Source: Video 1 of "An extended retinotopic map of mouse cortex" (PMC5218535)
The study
The authors use widefield fluorescence imaging in GCaMP6 reporter mice to map how visual space is represented across the cortical surface, and compare the maps with anatomical borders.

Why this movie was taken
It is an example of the raw data for mapping. A head-restrained mouse expressing the calcium indicator GCaMP6 (in pyramidal neurons; brighter when calcium rises) is imaged through a 5 mm round window over visual areas of the left hemisphere. A flickering checkerboard bar, 20 degrees wide, sweeps across a monitor at 9 degrees per second. Left panel: bar moving from lower to upper visual field. Right panel: nasal to temporal. Each shows the mean fluorescence change (ΔF) of 40 trials, in greyscale. Mapping images were acquired at 10 Hz; the exact line, playback timing and scale are not stated.

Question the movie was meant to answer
Where and when does cortical fluorescence change as the bar crosses the visual field, in each direction?

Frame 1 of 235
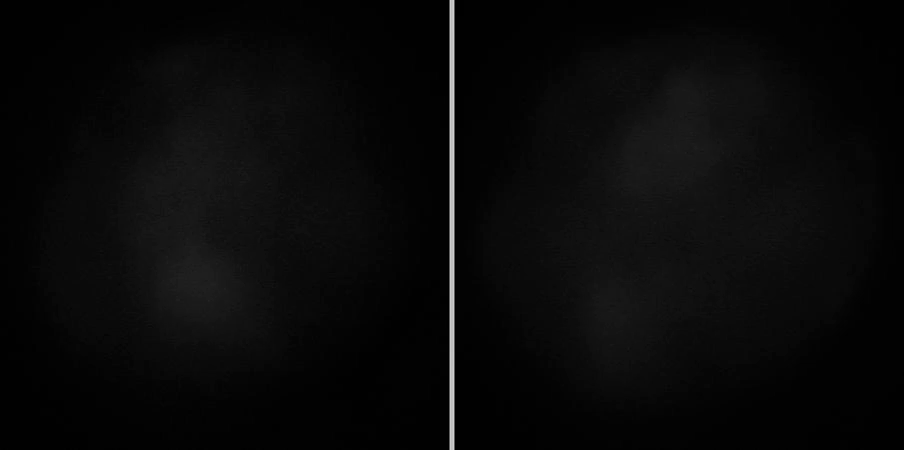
The visual cortex here is close to rest, with only weak calcium signal in its pyramidal neurons. Signals from the retina reach primary visual cortex (V1) mainly through the thalamus, and V1 passes them on to a ring of smaller higher visual areas. In V1 and many of these areas, neighbouring neurons view neighbouring parts of the visual field, so each area holds its own map. When the neurons fire, calcium enters through voltage-gated channels and binds GCaMP6, which brightens within tens to hundreds of milliseconds and fades more slowly. Each point therefore pools many cell bodies, dendrites and axons, not single neurons.

The sweeping bar turns position into time: each patch of cortex should respond when the bar crosses its receptive fields. Vertical and horizontal sweeps together give both map coordinates, and reversals in map direction can separate adjoining areas.

For now ΔF is low across the window. The vertical-sweep average has one faint patch with a weaker extension, and the horizontal-sweep average has two separate ones. An early response is unlikely, because the study's stimulus files start with about 2 s of blank grey and the recordings probably start with them. Averaging 40 trials suppresses activity not locked to the stimulus, so these patches may be leftover signal from a previous sweep, though residual spontaneous activity or blood-related signal is possible. One frame cannot decide, or assign the patches to areas.

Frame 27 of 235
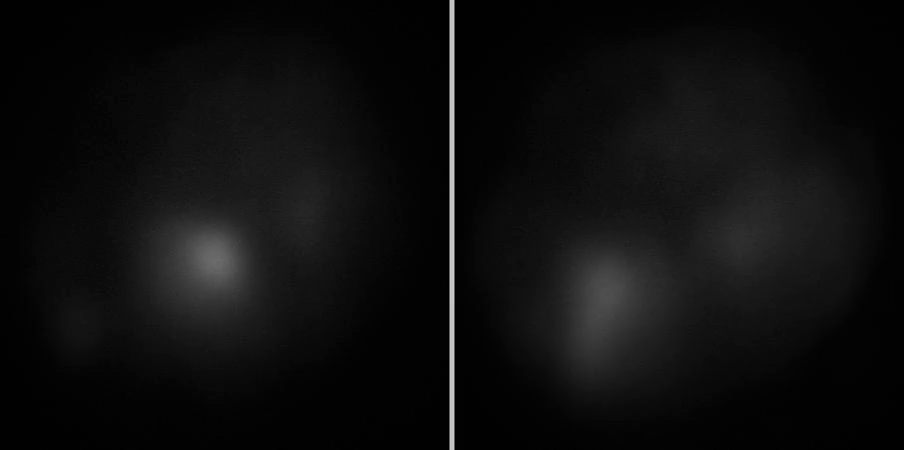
Visually driven firing has just begun, almost everywhere in the window at once. Calcium signal mostly sank over the first 20 frames, so leftover GCaMP6 signal or slow blood-related signal best explains the early patches; the vertical sweep's patch first rose briefly, to about frame 7. In the stimulus files the bar appears after 2.0 s of blank grey, close to frame 20 at 10 Hz, and ΔF starts to climb at frames 22–24 in both sweeps, including the dim upper cortex. The upward-moving bar is then only a sliver at the bottom of the monitor. So fast and broad a rise fits a response to the bar's sudden appearance, passed quickly to many areas, on top of the first map-specific drive.

The strongest responses are already local. The vertical sweep drives a compact focus, with much weaker patches on either side. The horizontal sweep drives an elongated patch and a broader, dimmer one. Separate populations lighting up together fit several areas each mapping the same part of visual space; the V1-to-higher-area delay, typically tens of milliseconds, would be hard to resolve at 10 Hz. The elongated patch may be a strip of neurons sharing a nasal position. A travelling focus would support retinotopy.

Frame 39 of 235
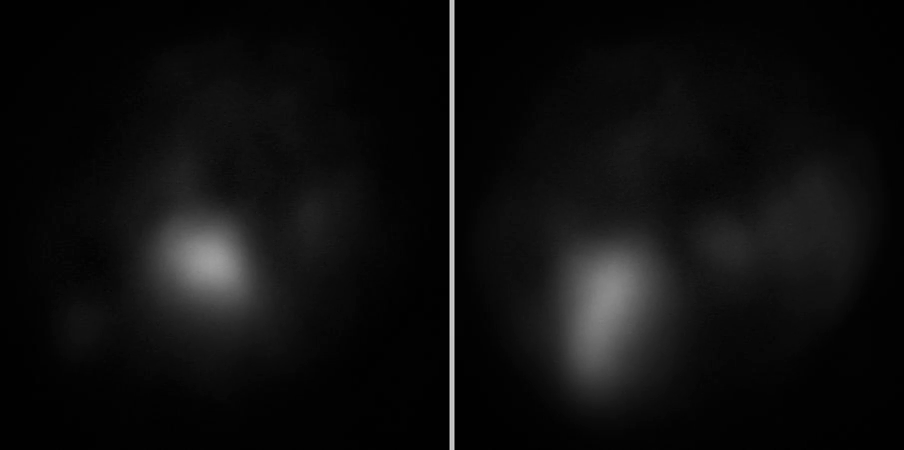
Pyramidal neurons in the main responding populations are probably being driven throughout this interval, so their calcium keeps building, while the window-wide response to the bar's appearance dies away. A 20-degree bar moving at 9 degrees per second takes about 2.2 s to pass any one point, longer for a receptive field with width, and GCaMP6 adds its own lag. In the vertical sweep, the focus brightens quickly and then levels off, perhaps because local drive grows as the onset component fades, with adaptation and inhibition also possible. It also broadens on the side away from the nearer weak patch, which fits recruitment of neighbouring neurons, but it has not clearly travelled.

In the horizontal sweep, the elongated population strengthens along its whole length, supporting a strip sharing a nasal position. The dimmer region rises only briefly, peaking near frame 29, then fades into a small spot and a broader patch, perhaps separate higher areas. The same cortex shows a similar brief rise and fall in the vertical sweep, with the bar in a quite different place. That favours a response to the bar's appearance over the bar leaving those neurons' receptive fields. The opposite time courses of the strip and the dimmer region argue against one uniform blood-related or arousal signal.

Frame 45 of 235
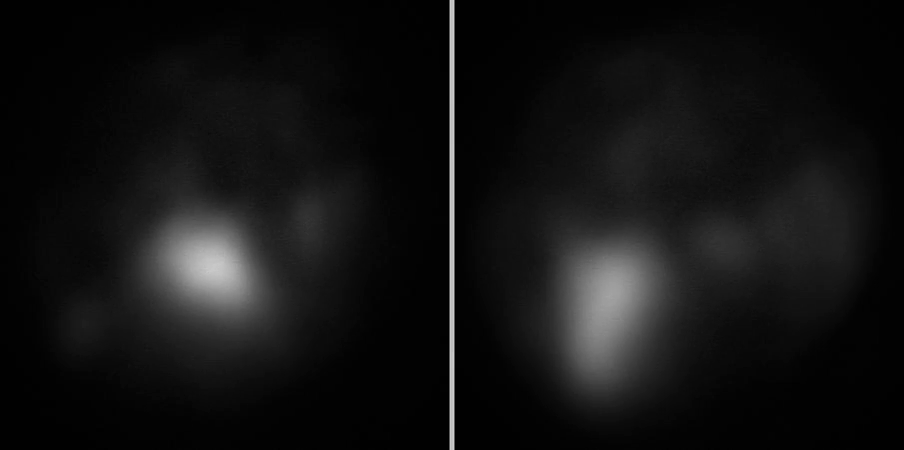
The neurons at the centre of the vertical-sweep response are still being driven, and calcium entry is outpacing its removal. GCaMP6 signal there climbs steadily, so the levelling-off I described earlier was only a pause, and adaptation had not capped the response. The brightest point stays almost in place while the flanks strengthen, one of them drawing out into a slanted shoulder. This fits more neurons with neighbouring receptive fields joining as the wide bar advances, though scattered light from a brighter centre would also enlarge the patch. Retinotopic travel is still not shown. The nearer weak patch also becomes slightly clearer, perhaps a higher visual area sharing this visual position.

In the horizontal sweep, the elongated population gains more modestly and keeps its orientation, while the dim populations change little. If the panels are aligned, the two main responses partly overlap: the same cortex, probably V1, would be responding to both sweeps, as neurons with both an elevation and a nasal–temporal position should.

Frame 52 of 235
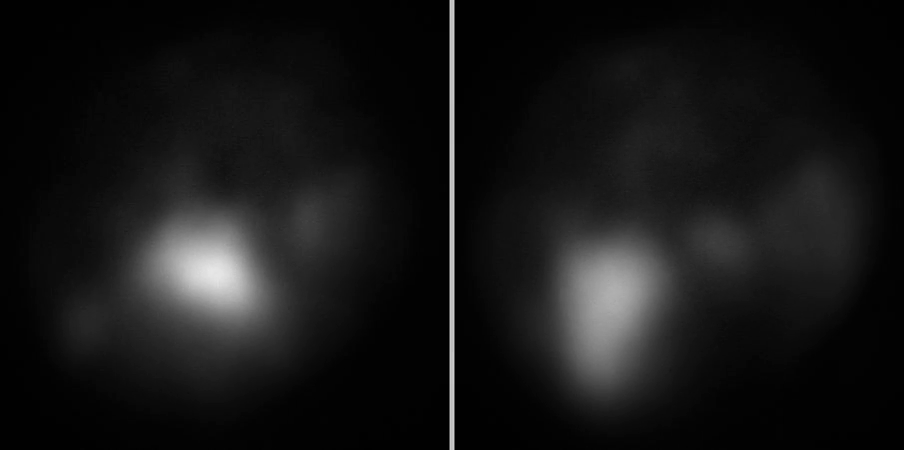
Drive to the main vertical-sweep population is still outpacing calcium clearance, and responsive neurons now fill more of a band than a spot. GCaMP6 signal at its centre keeps rising gradually, but the gain is lopsided: the flank away from the dim upper cortex strengthens about four times as much as the opposite one. The bright zone therefore leans that way, as it began to do a few frames ago. A bar spanning the monitor should excite a strip of neurons sharing one elevation, so the lengthening fits V1's map, and a one-sided gain fits neurons viewing the next elevations joining at the leading edge. Scattered light could account for some spread, but not readily for the asymmetry.

The horizontal-sweep population brightens less but widens, mostly at the end nearer the small dim spot, turning the strip into a wedge. Neurons with slightly more temporal receptive fields are probably joining before the first ones fall silent, as a 20-degree bar would allow. The two main responses lengthen along different axes, as expected if elevation and nasal–temporal position are mapped separately. The dim spot and outer patch also strengthen slightly, perhaps as higher areas. No trailing edge has faded in either sweep, so travel is suggested but not proven.

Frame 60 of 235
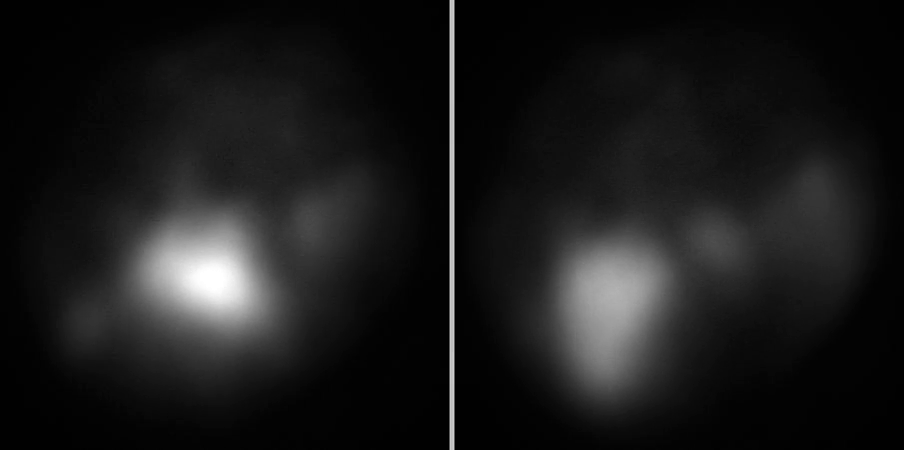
The two sweeps now drive their main populations differently. In the vertical sweep, calcium entry still exceeds clearance, and the response is advancing at its front. GCaMP6 signal rises several times more on the flank away from the dim upper cortex than on the near flank, so the bright zone keeps shifting the same way as in the last interval. That steady direction fits neurons viewing higher elevations joining as the bar climbs, although nothing has faded behind the front yet. The centre has now reached display white, so its true peak, or a plateau, is hidden.

In the horizontal sweep, the main population has nearly stopped brightening, while its broad end widens only slightly. Calcium entry and removal are probably close to balance across the patch, perhaps because some neurons are losing the bar as more temporal ones gain it; adaptation could also flatten the response. The small spot and part of the outer patch strengthen modestly while the main signal holds level. That favours local activity in separate, probably higher, visual areas over light scattered from the main patch. Neither main response has yet shown a fading trailing edge.

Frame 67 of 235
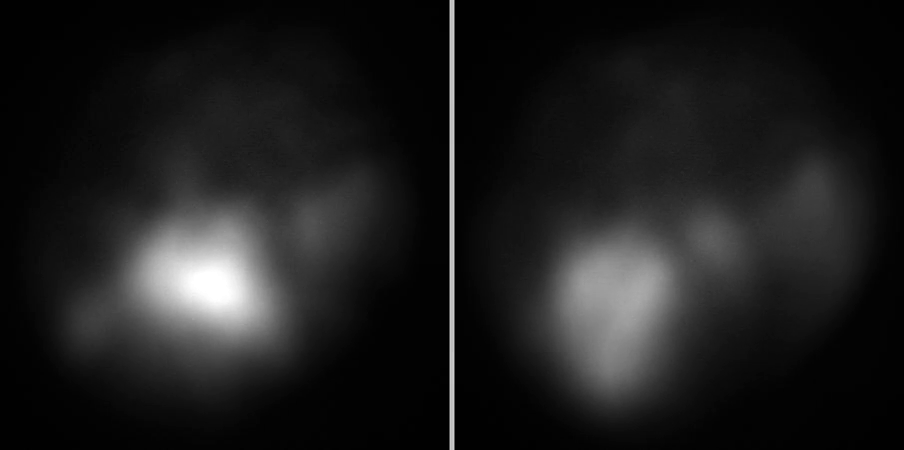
The horizontal-sweep strip is beginning to split. Calcium removal now outpaces entry along its middle, from the broad end to the narrow one, while neurons on both sides gain: the flank facing the small spot brightens by about a quarter and the opposite flank by less. Neurons with the most nasal receptive fields are probably losing the bar as more temporal ones gain it on either side, the first sign of retinotopic travel in this sweep. A narrow oblique dark streak appears within the patch. A surface vessel may sharpen it: active cortex typically draws in more blood after a second or so, and haemoglobin absorbs fluorescence. A vessel would not brighten the flanks.

In the vertical sweep, travel also becomes visible. The first-driven side of the core, nearest the dim upper cortex, slips slightly, while the far flank climbs clearly and both weak flanking patches brighten modestly. A small loss behind a larger gain ahead is what a moving bar should produce. The near-white centre is clipped, so the true peak between them cannot be placed exactly.

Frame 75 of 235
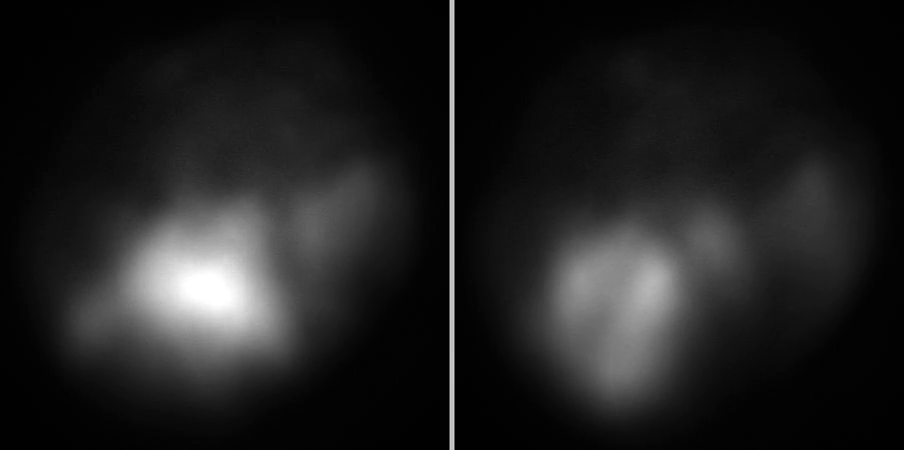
The horizontal-sweep population is no longer acting as one unit: GCaMP6 signal falls along its middle and narrow end, while the flank facing the small spot brightens and the opposite shoulder gains slightly. Neurons driven first are losing the bar as others gain it, a clearer moving response than before. The patch now looks like two ridges with a dim groove between them. In mouse cortex, V1 and the lateromedial area have opposite map handedness [PMC8826313], and V1's lateral border with lateral areas represents the space straight ahead [PMC8242089], so a nasal-to-temporal bar could drive two diverging responses. My earlier single-strip reading may therefore be too simple, although a vessel absorbing light could sharpen the narrow groove. The outer patch also fades slightly while the small spot holds, supporting separate timing.

In the vertical sweep, the response keeps advancing. The first-driven side of the core loses a little signal again, while the flank away from the dim upper cortex gains strongly and both weak flanking populations strengthen. Neurons viewing higher elevations are probably joining as the bar climbs; scattered light from a clipped, near-white core would not explain a loss on one side with a gain on the other.

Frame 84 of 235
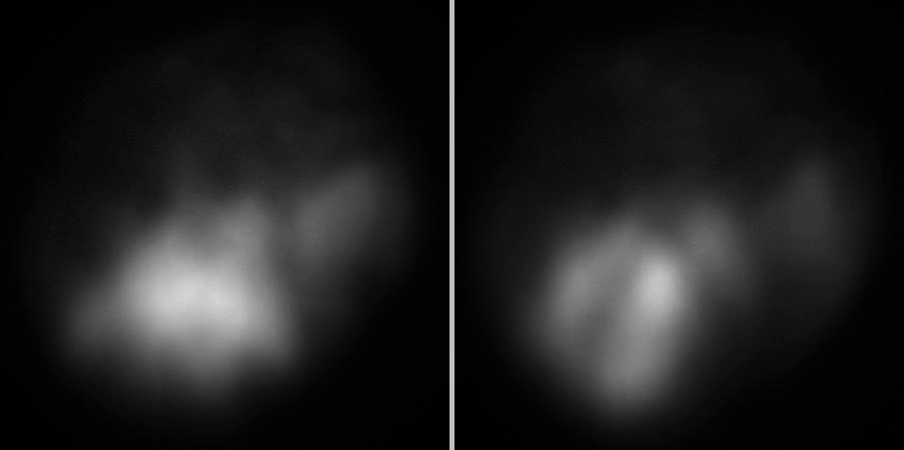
The main vertical-sweep population has passed its peak, and its activity is moving on. Calcium clearance now exceeds entry at its centre, probably because the bar is leaving the elevation those neurons view. GCaMP6 signal there falls by about a third, while the outer flank, on the side away from the weak elongated patch and the dim upper cortex, gains about a fifth. The weak flanking populations largely hold. The brightest zone flattens and shifts toward the gaining flank. Loss behind with gain ahead fits a front reaching neurons with later-crossed receptive fields better than unequal decay. Adaptation or delayed blood absorption could add to the central loss, and display saturation hid its start.

In the horizontal sweep, the two ridges separate further. The one facing the small spot brightens, especially at its near end, while the groove deepens and the opposite ridge edges slightly outward. Activity growing on one flank as the middle falls strengthens the case for responses diverging from a shared nasal border, since a vessel could darken the groove but would not brighten a ridge. Area identities remain a guess.

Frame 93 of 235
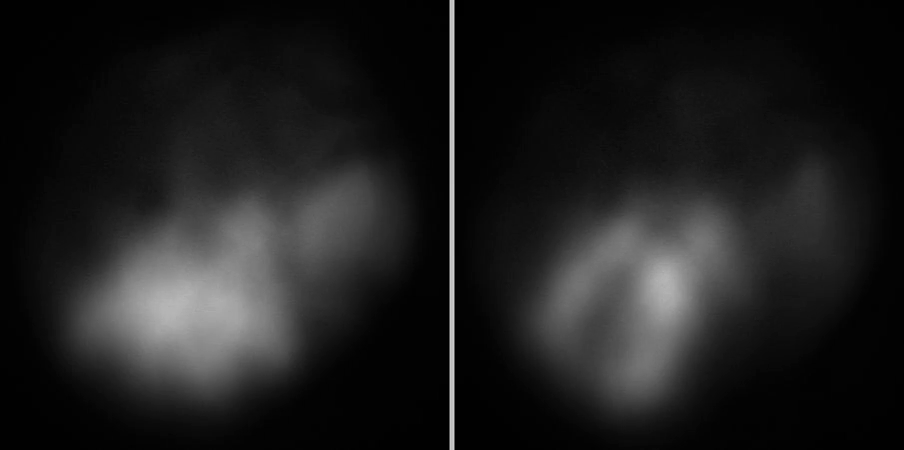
Neurons at the original centre of the vertical-sweep response keep falling silent while those farther along the flank away from the weak elongated patch become more active. GCaMP6 signal declines steadily through the core, but the outer shoulder strengthens, most at its far edge, so the brightest zone drifts outward. Continued gain beside continued loss fits the bar reaching new receptive fields, as in the last interval, and uneven decay alone would not raise the far edge. The weak patch holds or strengthens slightly, probably because that separate population is driven later or longer.

In the horizontal sweep, neurons in the middle have largely lost their drive: the groove deepens and widens into a gap, and the far ridge becomes a narrow arc shifted outward. The ridge facing the small spot dims overall as it advances, losing its inner margin while its leading side gains. The small spot strengthens modestly and the outer patch fades. A widening gap between ridges moving apart favours two diverging responses, as mirror-image maps would produce, over a fixed vessel. The spot's later rise could be a separate area or the same front advancing.

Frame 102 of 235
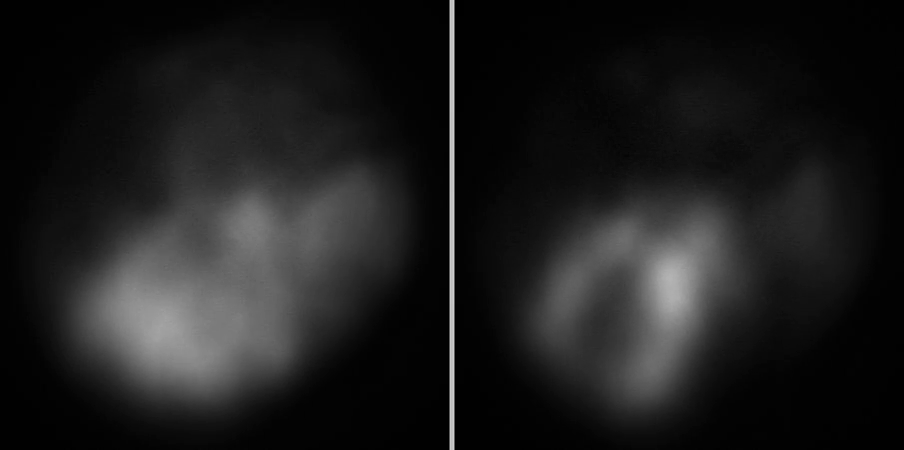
Neurons on the flank away from the weak elongated patch now dominate the vertical-sweep response, because calcium is clearing faster from the original core and the side nearer that patch. GCaMP6 signal falls steadily there, while the outer rim of the flank gains about a third, moving the brightest zone outward. New firing at the rim is needed for that gain, so travel is now the better reading, although the peak itself dims as it moves. A small population beside the main response brightens slightly and separates as the cortex between them darkens, which argues against scattered light and suggests a distinct area or map position. The elongated patch now fades, so its earlier persistence probably meant later rather than sustained drive.

In the horizontal sweep, the gap deepens and widens as the ridge facing the small spot moves away from it. The ridge's bright near end keeps its brightness while it moves, gaining ahead and losing behind, so newly driven neurons are replacing those the bar has left. The opposite arc and outer patch dim modestly. Movement of the inner ridge further supports an advancing retinotopic front over a fixed vessel shadow.

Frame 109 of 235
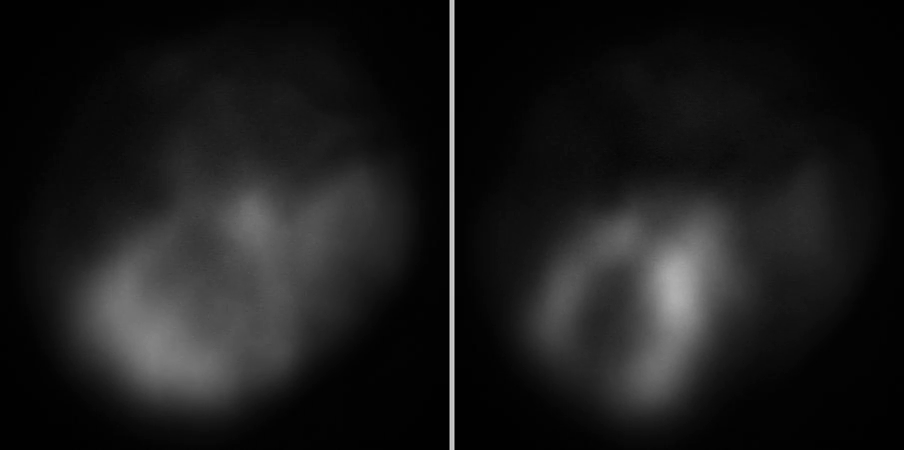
Calcium keeps clearing from the first-driven neurons of the vertical-sweep response, probably because the bar has moved on to elevations that other cells view. GCaMP6 signal drops fastest and steadily through the old core, leaving a dim hollow bordered by a crescent on the outer flank. The crescent's brightest part slips a little farther outward but dims too, and its outermost rim gains only slightly, so here unequal decay contributes more than fresh recruitment. Delayed blood absorption could deepen the hollow. The small population beside it nearly holds its signal and a faint rim extends from it along the core's other side, further evidence for a separately timed group, while the elongated patch fades slowly.

In the horizontal sweep, the inner ridge's bright near end dims slightly as it keeps moving away from the hollow. The clearest gain lies along the ridge's outer flank and toward its far, narrow end, while its upper part changes little. Loss behind with gain ahead fits a front reaching more temporal receptive fields. The small spot, just beyond the upper part, does not brighten with this gain, so it has not simply become the front. The opposite arc changes little, so divergence is now mostly on one side.

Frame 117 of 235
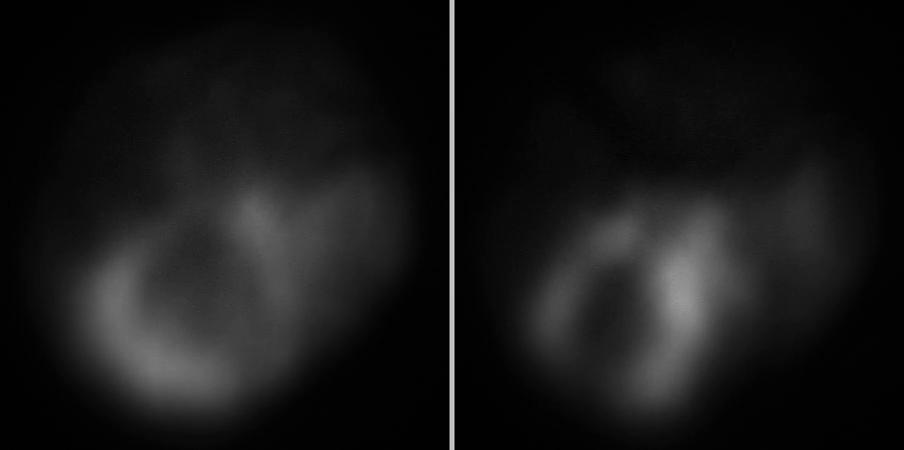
Calcium is now clearing across most of the vertical-sweep response, with new drive limited to its outer edge. GCaMP6 signal falls steadily in the old core, and the crescent dims and thins from its inner edge while its outermost rim still gains slightly. Its activity therefore sits farther out mainly because the inner neurons fall silent first, with a little recruitment at the rim. The small population beside the core dims only slightly, and its rim stands out as a strip while the elongated patch keeps fading, as expected if this separate group reaches the same elevations later.

In the horizontal sweep, the inner ridge's bright near end dims and shifts slightly outward, while the opposite arc dims modestly. The outer patch and the cortex between it and the ridge barely change, a slight diffuse lift too small to assign to any one area. Their holding steady while the main ridge declines does suggest that their signal is not just light scattered from it.

If the panels are aligned, the two hollows partly overlap. Those neurons may view a position crossed early in both sweeps, though delayed blood absorption in recently active cortex could also darken both.

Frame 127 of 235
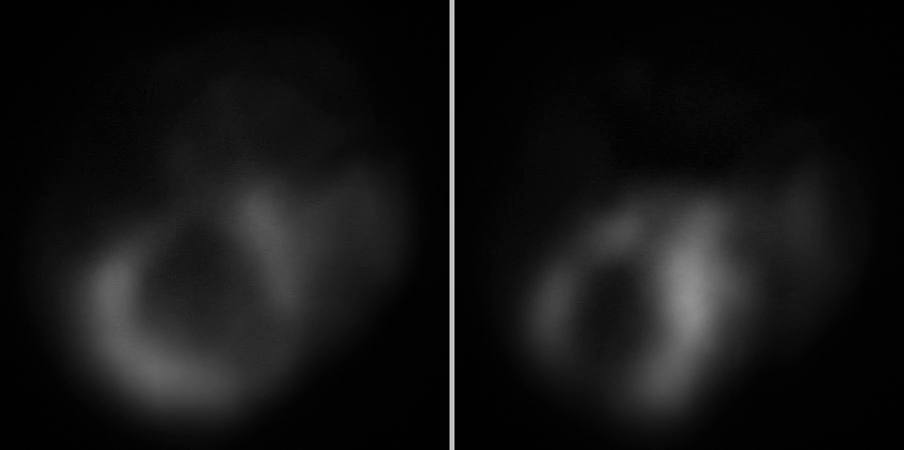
Two groups of neurons with different timing now stand apart in the vertical sweep. Calcium keeps clearing from the early-driven core, and GCaMP6 signal there falls gradually on the side facing the small population. That population holds most of its signal along an oblique strip, whose far end sharpens mainly because its surroundings darken. A lasting strip beside emptying cortex fits a separate area, or part of the map, driven later. The outer crescent dims slowly with almost no displacement, so slow decay explains it better than new recruitment.

In the horizontal sweep, the inner ridge nearly keeps its brightness while edging outward and losing its inner margin, as expected if more temporal neurons replace those the bar has left. The opposite arc thins in the middle into a small upper focus and a larger lower patch, perhaps two lateral higher areas, although a crossing vessel could also divide it. The outer patch fades slightly, with nothing to suggest that the front has reached it.

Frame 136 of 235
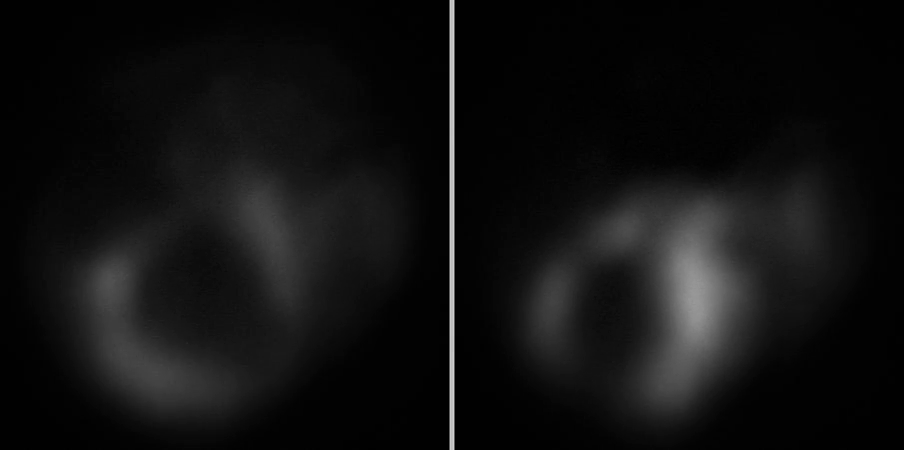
Calcium is still clearing from most neurons driven by the vertical sweep, with no sign of a new group firing. GCaMP6 signal falls steadily through the outer crescent without displacement, more along its lower arc than at its upper end, which now stands out as a small focus only because it fades more slowly. The oblique strip also dims, so its neurons are losing drive too, just later than the core. If the panels are aligned, this strip overlaps the horizontal sweep's inner ridge, so my separate-area reading is less secure: it may be a slowly decaying part of the same area's map.

In the horizontal sweep, the inner ridge keeps its peak brightness while it moves slightly toward the outer patch, filling its outer flank and losing its inner margin. Constant signal at a moving position points to new neurons replacing those the bar has left, as in retinotopic travel. The opposite arc dims only slightly in place, and the outer patch holds, perhaps a higher area still receiving input.

